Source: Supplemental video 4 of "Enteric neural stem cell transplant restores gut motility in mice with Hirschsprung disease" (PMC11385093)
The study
The authors isolate enteric neural stem cells from the small intestine of young mice, grow them as neurospheres and inject them into the colon of Ednrb-KO mice, a model of Hirschsprung disease in which the distal bowel lacks enteric ganglia. They then examine the recipient colon.

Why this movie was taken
It is the transplanted condition (Ednrb-KO + cells, injected into the mid-colon) of a three-way comparison with untreated Ednrb WT and Ednrb-KO colons. About two weeks after transplantation the colon was removed, emptied, cannulated at both ends and laid horizontally in an organ bath of warm, oxygenated Krebs solution. It is a greyscale view of the whole organ, with no fluorescent marker; changes in gut outline and diameter are what is measured. A ruler in centimetres lies below. Recordings lasted 10 min; playback speed is not stated and no clock is printed. Which end is proximal is not labelled.

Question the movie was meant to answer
What contractile activity, if any, does the transplanted colon show, and where and in what pattern along its length?

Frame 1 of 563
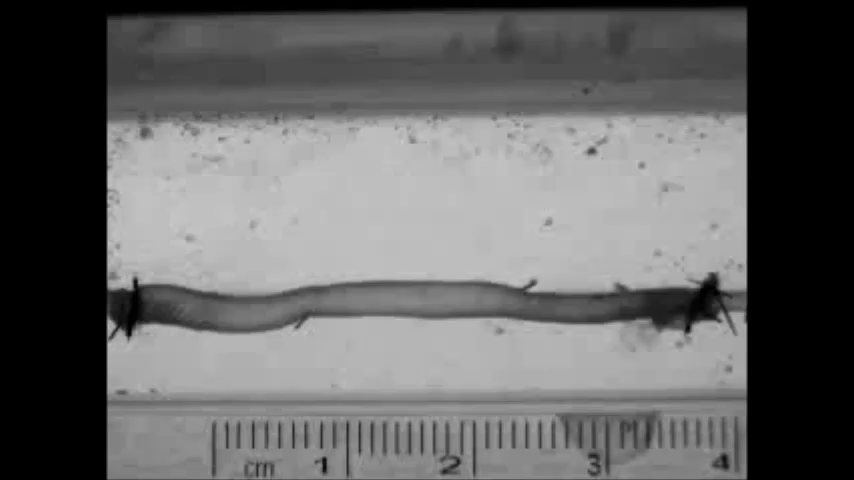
This colon is a muscular tube with an outer longitudinal layer and an inner circular layer of smooth muscle, electrically paced by interstitial cells of Cajal. Normally the myenteric plexus between the layers coordinates them: excitatory motor neurons release acetylcholine and tachykinins, inhibitory neurons release nitric oxide and purines, and interneurons link rings of contraction into waves that travel along the gut. Without Ednrb signalling, neural crest cells fail to colonise the distal bowel, so muscle and pacemaker cells there lack local ganglia. Muscle can still contract myogenically, so movement alone would not prove that the grafted cells have made working circuits. The test is whether contractions appear, where they start, and whether they propagate.

At this moment the wall looks mostly relaxed. The roughly 4.4 cm between the ties is a smooth, gently bending tube about 2.5–3 mm wide along most of its length, with a pale, fluid-distended lumen and no ring of circular muscle pinching it. One end is narrower and darker beside its tie, which could be local tone, thicker wall or bunched tissue; a single frame cannot separate these. Neither the proximal end nor the unlabelled graft can be identified here.

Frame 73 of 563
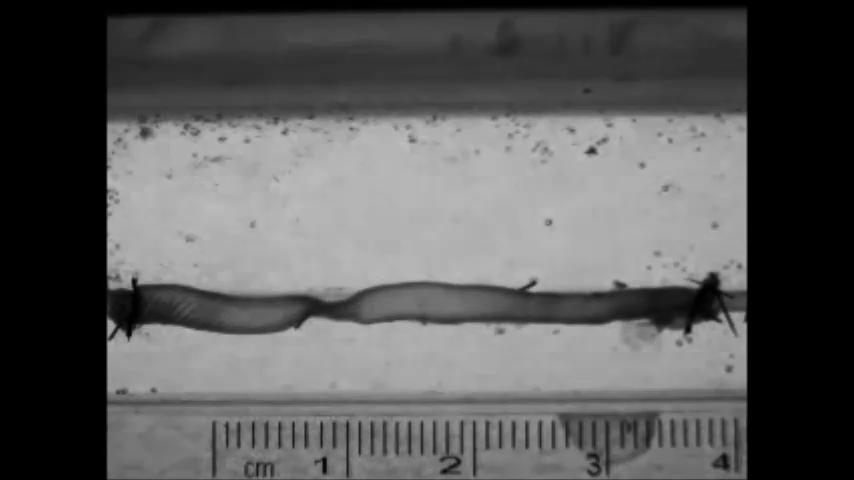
The colon has begun a strong, local contraction. Circular muscle about 1.5 cm from the tie opposite the dark end has squeezed the tube from roughly 2.7 mm to about 1 mm, displacing fluid into neighbouring segments; the middle segment looks slightly fuller beside it.

The preparation came first: the mid-colon bowed between its fixed ties, then straightened just before the ring appeared. Bowing means the tube lengthened, probably through longitudinal relaxation or filling, and straightening suggests longitudinal shortening. The ring began with an abrupt edge, then deepened, and its tapered shoulder spread about 3 mm toward the mid-colon. That is recruitment of adjacent muscle, not yet a travelling wave, because the tightest point has barely moved.

Excitatory neurons releasing acetylcholine, native or graft-derived, could drive such a ring, but so could stretch-triggered myogenic activity. Whether the site lies in the grafted zone is unknown.

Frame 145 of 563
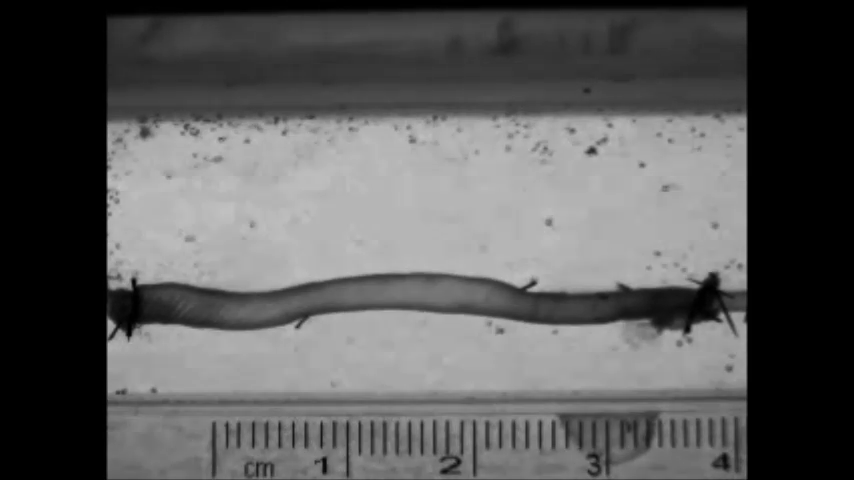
The colon is contracting rhythmically, and its contractions travel. The first ring held near a small tag on the wall, about 1.3 cm from the nearby tie, until about frame 75. It then moved into the mid-colon: muscle behind it reopened while muscle ahead closed, so that by 80 the tightest point, about 1.6 mm wide, lay roughly 6 mm past the tag. It weakened beyond there, to about 2.1 mm wide at 9 mm by 83. A mild narrowing, from about 3.0 to 2.5 mm, with darker wall, reached about 14 mm by 86. No ring appears at the dark end.

The second ring, starting at 103 just on the tie side of the tag, repeats this: a slow stage lasting about 20 frames, then a run to about 6 mm by 127 and mild narrowing farther on by 131. The gut is now open and bowed again.

The strong part is active recruitment. The faint part may be a weakening contraction or lumen not yet refilled.

A repeated origin suggests a local pacemaker, either interstitial cells or a neural circuit. Contraction ahead with relaxation behind would suit excitatory and inhibitory neurons in sequence, but coupled muscle could do the same.

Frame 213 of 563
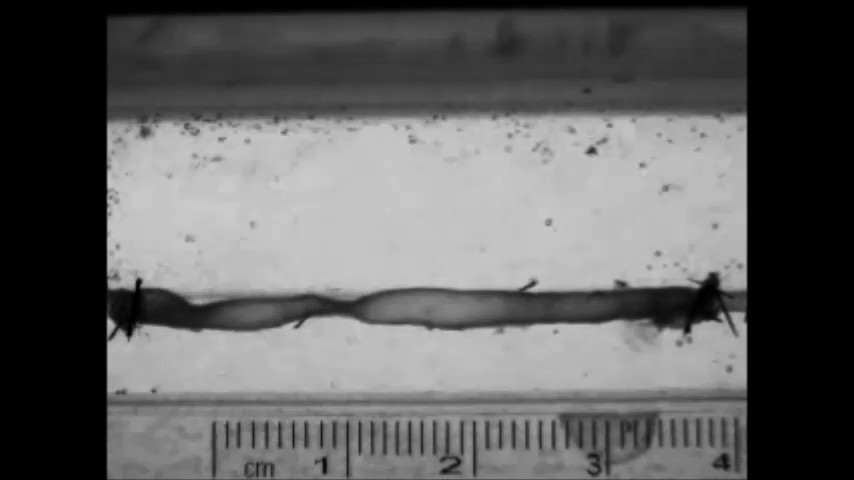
The colon contracts again after a longer rest, and this time the activity begins beside the tie opposite the dark end. Circular muscle there darkens and narrows from about frame 179 while the tag region stays open. The front of this narrowing creeps from about 1 mm to 5 mm from the tie by 195, forming a notch about 1.9 mm wide by 200. The tag region starts to narrow only at 193, just on its tie side, roughly 14 frames later. The tube straightens around 202, consistent with longitudinal shortening.

The tag ring loosens in patches near 206, then tightens again to about 1.3 mm, its tightest point now almost 3 mm past the tag. The notch stays about 1.9 mm wide and shifts to about 5 mm from the tie. The pocket between them keeps nearly its resting width, about 3 mm, so stretch by trapped fluid is not obvious. The mid-colon does not constrict yet.

The order suggests a second starting site near the tie that leads the tag. Interneurons or coupled pacemaker cells could link them, but the long lag also allows two independent bursts. The irregular interval does not distinguish graft-derived neurons from native ones or muscle.

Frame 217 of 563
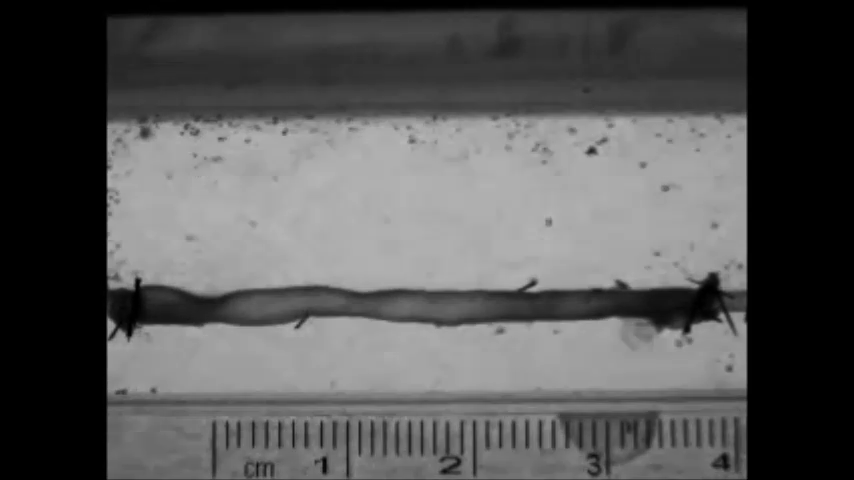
The circular contraction near the tag is travelling into the mid-colon as it weakens. Over four frames the tightest point moves from almost 3 mm to more than 4 mm past the tag, while its width grows from about 1.3 to 2.1 mm and the muscle at the tag reopens behind it. The mid-colon narrows from about 3.0 to 2.6 mm as the ring passes. Wall as far as 9–14 mm past the tag also narrows mildly, by about 15%, at 216–217. This is a third wave toward the mid-colon, shorter in its strong part than the first two.

The faint narrowing farther on could be weak circular contraction. It could also be passive, as fluid drains back through the reopened gap, so net transport remains uncertain.

The notch near the tie stays partly contracted at about 2.1 mm, and lies about 6 mm from the tie, so the two sites can relax independently. The tube remains straight, suggesting that longitudinal shortening has not yet reversed.

Inhibitory nitric oxide or purine release could drive the reopening, but loss of excitation or the end of a myogenic burst would look the same.

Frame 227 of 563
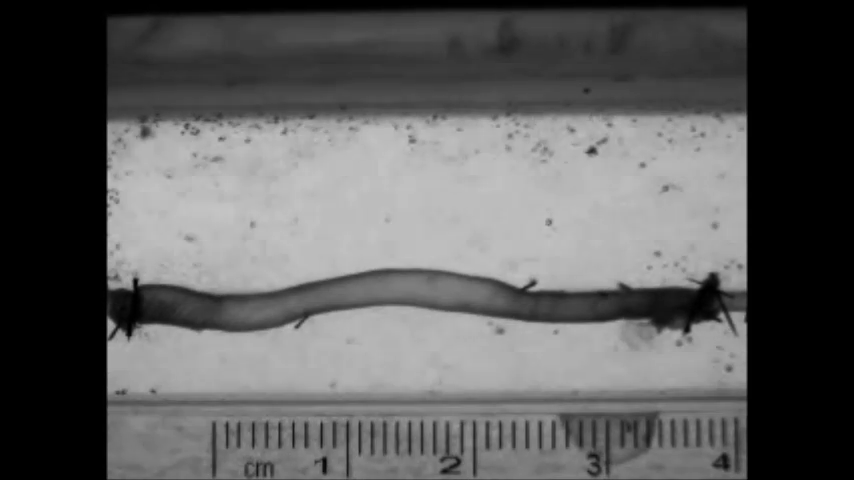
The colon is returning to its relaxed phase, and the two sites let go in sequence. The ring that had entered the mid-colon loosens where it stands, about 4 mm past the tag, and its notch fades by about frame 222. The mid-colon bows by about 1.5 mm over those same few frames, then changes little. The notch near the tie holds longest, opening to about 2.8 mm by 227.

Bowing as the rings open, when luminal pressure should fall, favours longitudinal relaxation over filling as the cause of lengthening, though inflow through the cannula cannot be excluded. Near-simultaneous release of both layers suggests a shared trigger, either the end of excitatory drive or inhibitory transmission, but a muscle burst ending would also fit.

The mild narrowing 9–14 mm past the tag is gone by about 220, and a dark edge withdraws along the same stretch. Wall nearer the dark end stays close to its usual 2.4 mm, so the contraction faded partway and no ring reached that end.

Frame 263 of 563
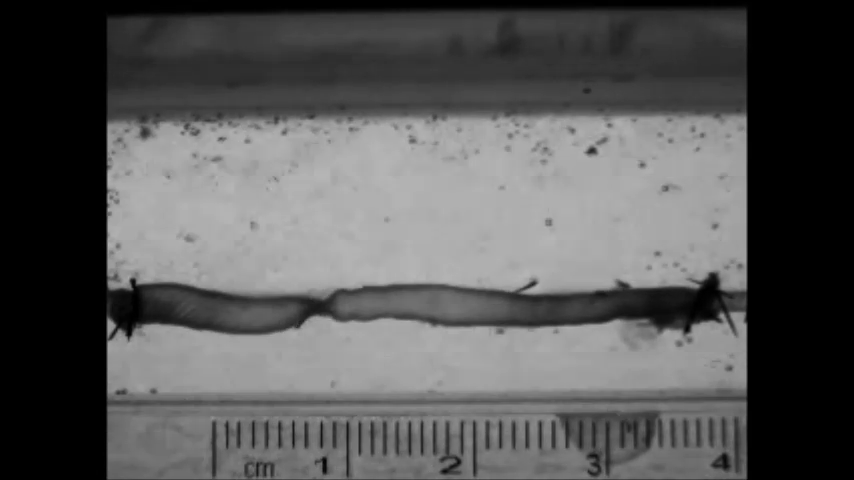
The colon is now firing its circular contraction at the tag in quick succession. A ring begins by frame 230, is tight at 239 and has largely reopened by 245. Another starts at 247, is tight by 251 and still holds at 263, at about 1.3 mm. The site therefore recovers within roughly a dozen frames, so the longer rests earlier were probably not set by muscle refractoriness alone. This time the segment beside the tie does not contract, so the tag region does not need it to fire.

Both rings start just on the tie side of the tag. The first moves past it by almost 3 mm and dies there, well short of where earlier waves went; the second has moved about 1 mm past it. Because the tag moves with the tissue, this is real propagation in a repeated direction, and its extent varies between beats. The mid-colon fills slightly, to about 3.2 mm, without constricting.

The second ring closes while the tube is bowed, and straightening comes later. Longitudinal shortening therefore need not precede circular contraction, correcting the fixed order I implied. Clustered bursts could come from excitatory neurons or from a myogenic pacemaker that fluid stretch keeps re-exciting.

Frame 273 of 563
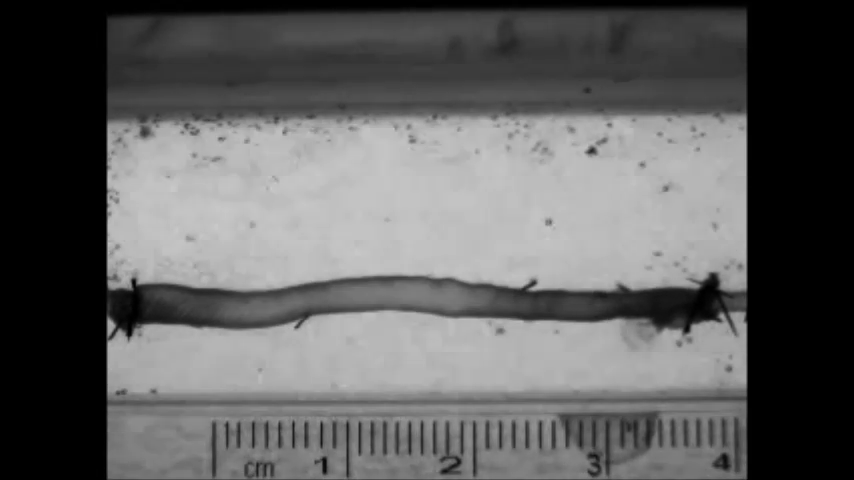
The circular contraction travels again, and this run is the fastest yet. The muscle beside the tag relaxes while muscle farther into the mid-colon squeezes: the narrowest point is about 1 mm past the tag at 263, nearly 4 mm at 265 and 6 mm at 266. Wall that was about 3 mm wide there narrows to roughly 1.6 mm, with wider gut on both sides. Such a local neck points to active recruitment, since fluid draining back through the reopened ring would narrow the segment more evenly. Several millimetres of wall begin narrowing almost together at about 264, so activation spreads faster than the neck itself moves.

The neck weakens from 268, reaching about 2.2 mm wide at 9–10 mm past the tag by 269. A mild narrowing lingers to about 14 mm until 273, as the tube bows again, well short of the dark end.

This matches the first two waves in route and reach, although the tie segment was silent. Contraction ahead with relaxation behind would suit excitatory and inhibitory neurons acting in sequence, but spread through coupled muscle and pacemaker cells could look similar. With the proximal end unlabelled, its direction cannot be called oral or anal.

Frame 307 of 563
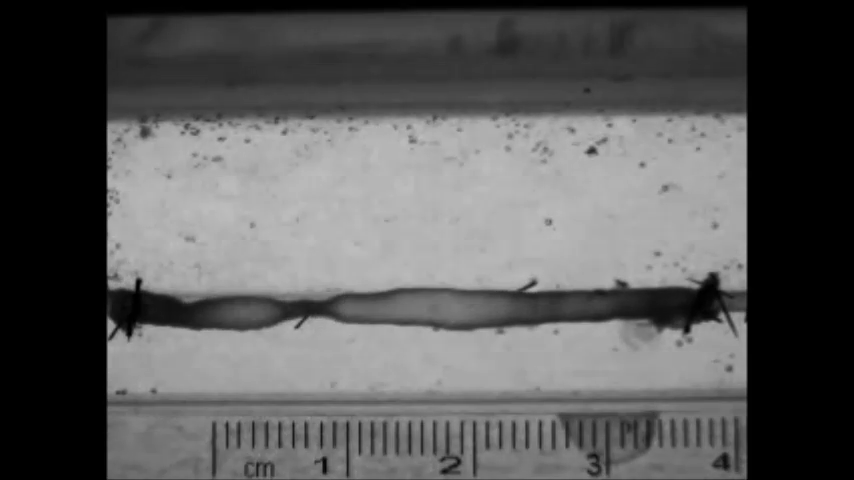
The colon has begun another contraction at the tie end, and this time its spread to the tag can be followed. After the last ring faded, the wall stayed open and bowed through about frame 284. The segment beside the tie darkened and narrowed from 286, and its circular muscle formed a notch about 4 mm from the tie by 296. The front then kept moving: a shallow narrowing, of about 10–15%, crossed the pocket between the two sites between 296 and 300. The tag region began to squeeze at 300 and reached about 1.3 mm by 307, while the mid-colon filled to about 3.1 mm.

The order repeats the earlier tie-led contraction, but the lag is about the same as the time the front takes to cross the pocket. That favours one contraction spreading along the wall over two sites firing separately. Interneurons or coupled pacemaker cells could carry it, and displaced fluid could help.

The tube first straightens at 296–299, after the tie segment contracts but before the tag closes, bows briefly, then straightens fully by 304. Longitudinal shortening is thus tied to the episode as a whole rather than to the tag ring.

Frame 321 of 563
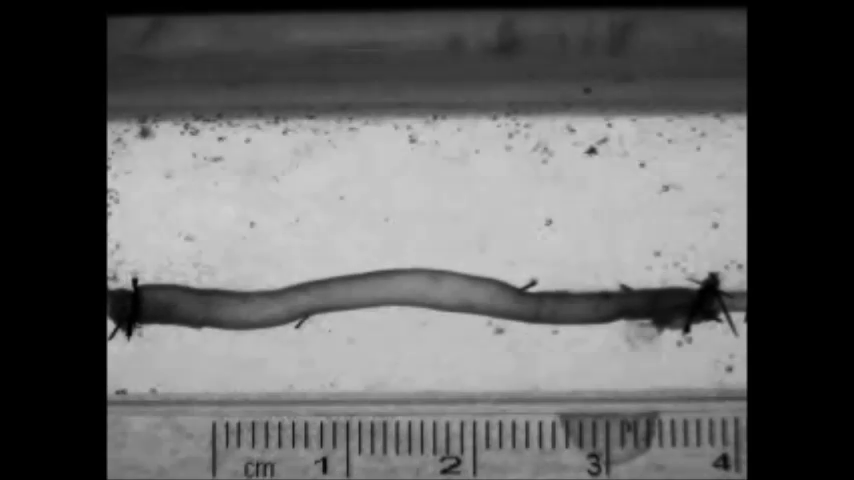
The colon sends this contraction on into the mid-colon, the fifth such wave. By 309, circular muscle at the tag is reopening while the tightest point, about 1.4 mm wide, lies 2 mm past it. By 312 it is more than 5 mm past the tag, weakened to about 1.7 mm. It then stalls and fades by 316–319. Wall out to about 14 mm narrows only mildly and briefly, around 311–314.

With the earlier notch near the tie, activity has progressed in order over about 1.5 cm, toward the dark end. The strong squeeze again gives out inside the mid-colon, though some earlier waves carried it to 8–9 mm, so the limit is a zone rather than a point. Neuronal or pacemaker coupling may become sparse there, or the drive may simply decay. Graft boundaries are unmarked, so this cannot be assigned to transplanted neurons.

The notch near the tie persists until about 316 and relaxes after the tag region, so relaxation does not follow the activation order. Bowing returns only as the wave dies, consistent with longitudinal muscle relaxing late.

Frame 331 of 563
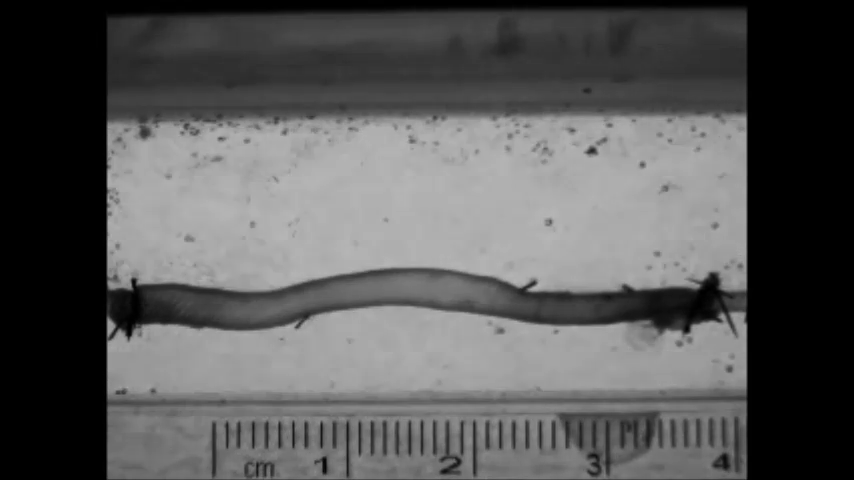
The colon is resting between contractions, with both muscle layers relaxed. The wall stays open, about 2.8 mm wide at the tag and 3.1 mm beside the nearby tie, and the mid-colon keeps its bow, so neither circular squeezing nor longitudinal shortening has restarted. Similar quiet gaps preceded earlier contractions. In mouse proximal colon, neurons normally hold the muscle quiet between migrating contractions by releasing nitric oxide [PMC6416298]. That could be happening here, but so could a simple lack of excitatory or pacemaker drive.

Faint oblique striations show again in the segment beside the tie where the last contraction began, as they did at earlier rests. These are probably mucosal folds seen through the relaxed wall rather than a new ring. Oblique folds are typical of the proximal colon in mice, so this end may be proximal. If so, the travelling contractions ran aborally, as propulsive waves should, and faded partway. The folds are too faint to settle orientation, and they say nothing about where grafted neurons lie.

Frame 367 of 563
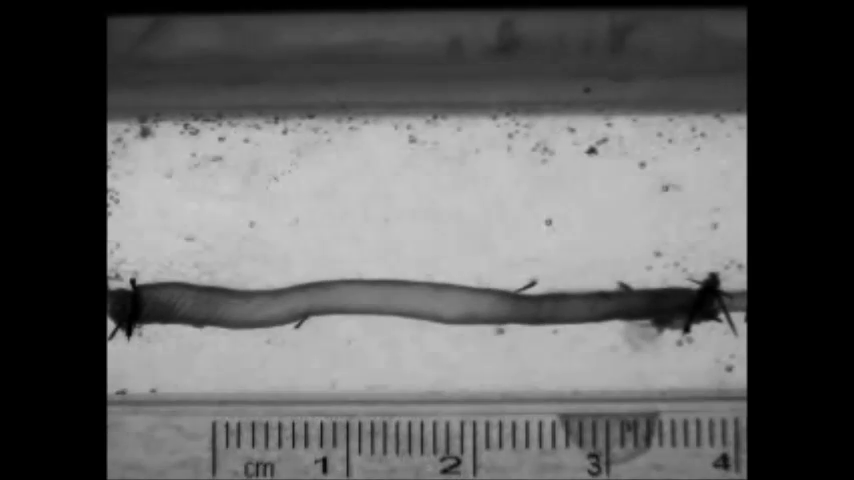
The colon stays in its longest quiet stretch so far, then shortens without any circular squeeze. Through frame 361 the wall at the tag and beside the nearby tie remains open, and the bow only flattens slightly near 343 before returning. Between 361 and 367 the tube straightens more clearly, its arch dropping by about 1.3 mm.

Longitudinal muscle contracting on its own would explain this, and the small straightening near 156 also came without a ring. The two layers can therefore act separately. The mid-colon does not widen as it shortens, staying near 3.0 mm, so fluid leaving the segment and lowering pressure could also contribute.

Both of these silent shortenings fall roughly midway through the two longest gaps between waves. A regular rhythm that sometimes shortens the tube without recruiting circular muscle would fit, though two cases are few.

The wall next to the dark end narrows slightly, from about 2.6 to 2.4 mm, probably by passive stretch or mild tone. Oblique folds near the opposite tie persist, modestly supporting that end as proximal.

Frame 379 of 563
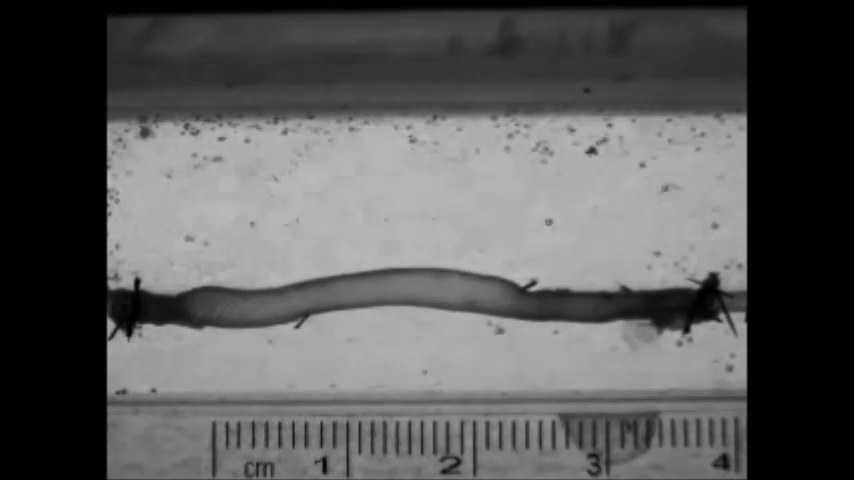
The circular muscle has started contracting right beside the tie opposite the dark end, and the contraction is spreading toward the mid-colon. The tube straightens a little more through 371. From 373, wall next to the tie darkens and narrows from about 3 to 2.3 mm, and the front of this narrowing moves from roughly 1 mm to 4 mm from the tie by 379. The wall at the tag remains open. This again places the earliest activity near the tie, as at 179 and 286, and fits a recurrent starting zone there, either neural or pacemaker-driven.

The mid-colon widens only slightly, to about 3.1 mm, but bows by about 1 mm as the narrowing advances. Displaced fluid may therefore be filling and lengthening it, with or without longitudinal relaxation, so my earlier preference for relaxation does not hold for every bow.

Beyond the bow, the wall toward the dark end stays about 2.3–2.4 mm wide, so the sharp dark edge there reflects bending rather than a new contraction.

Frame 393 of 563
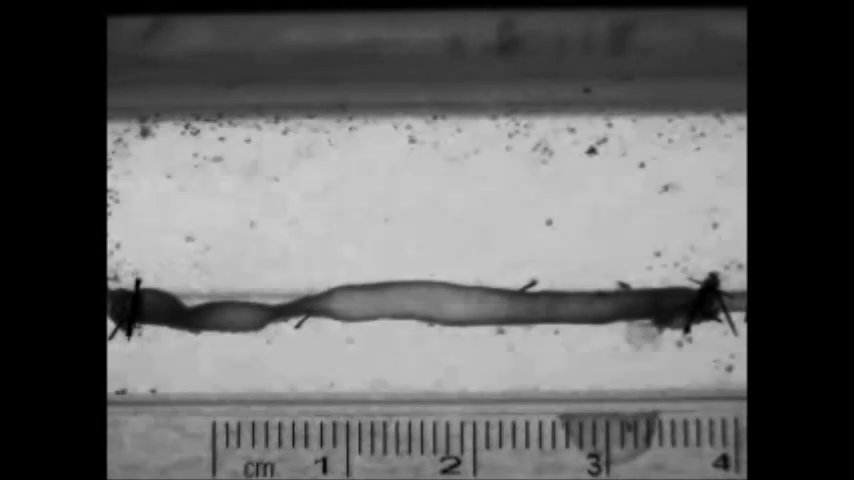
The colon repeats its spread in the same order: contraction begins near the tie opposite the dark end and moves along the wall to the tag. By 384 the early narrowing has sharpened into a notch about 4 mm from the tie. From there a shallow narrowing crosses the pocket, roughly 1 mm per frame, between 382 and 388, and then squeezes just on the tie side of the tag, where the ring is about 1.4 mm wide by 393. A continuous front with the same timing as the previous one favours a linked pathway over two sites firing together by chance.

Behind the notch, the wall next to the tie reopens to about 2.7 mm, so contraction has moved forward with relaxation behind it. The pocket narrows rather than swells before the tag ring forms, to about 2.4 mm by 393, which weakens local stretch as the trigger. Interneurons or coupled pacemaker cells could carry the signal.

The mid-colon fills to about 3.2 mm and straightens as the ring tightens, but has not yet pinched.

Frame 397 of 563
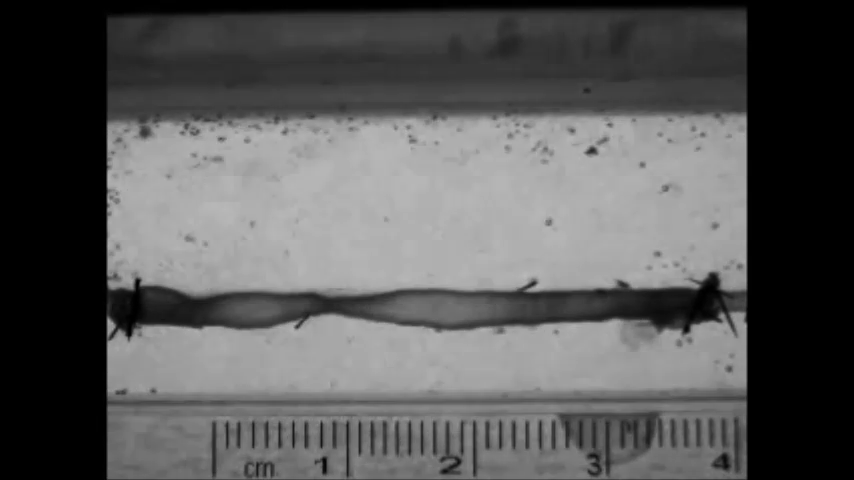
The circular contraction is travelling again, at the start of the sixth wave toward the mid-colon. Relative to the tag, the tightest point moves from about 2 mm on the tie side to 2 mm beyond it in four frames, staying about 1.4 mm wide. Muscle just behind the tag reopens as muscle ahead is recruited, so the ring itself moves rather than the whole tube sliding past.

The pocket behind widens from about 2.4 to 2.9 mm and the notch near the tie partly relaxes, while the mid-colon narrows from about 3.2 to 2.9 mm. Fluid may leak back through an incompletely closed ring, or leave past the far end, so forward movement of the ring does not prove net propulsion. The tube straightens further, consistent with longitudinal shortening alongside the wave.

Repetition of this path favours a stable conducting route, through neurons or coupled pacemaker cells. The ring has not yet reached the zone where the earlier waves faded.

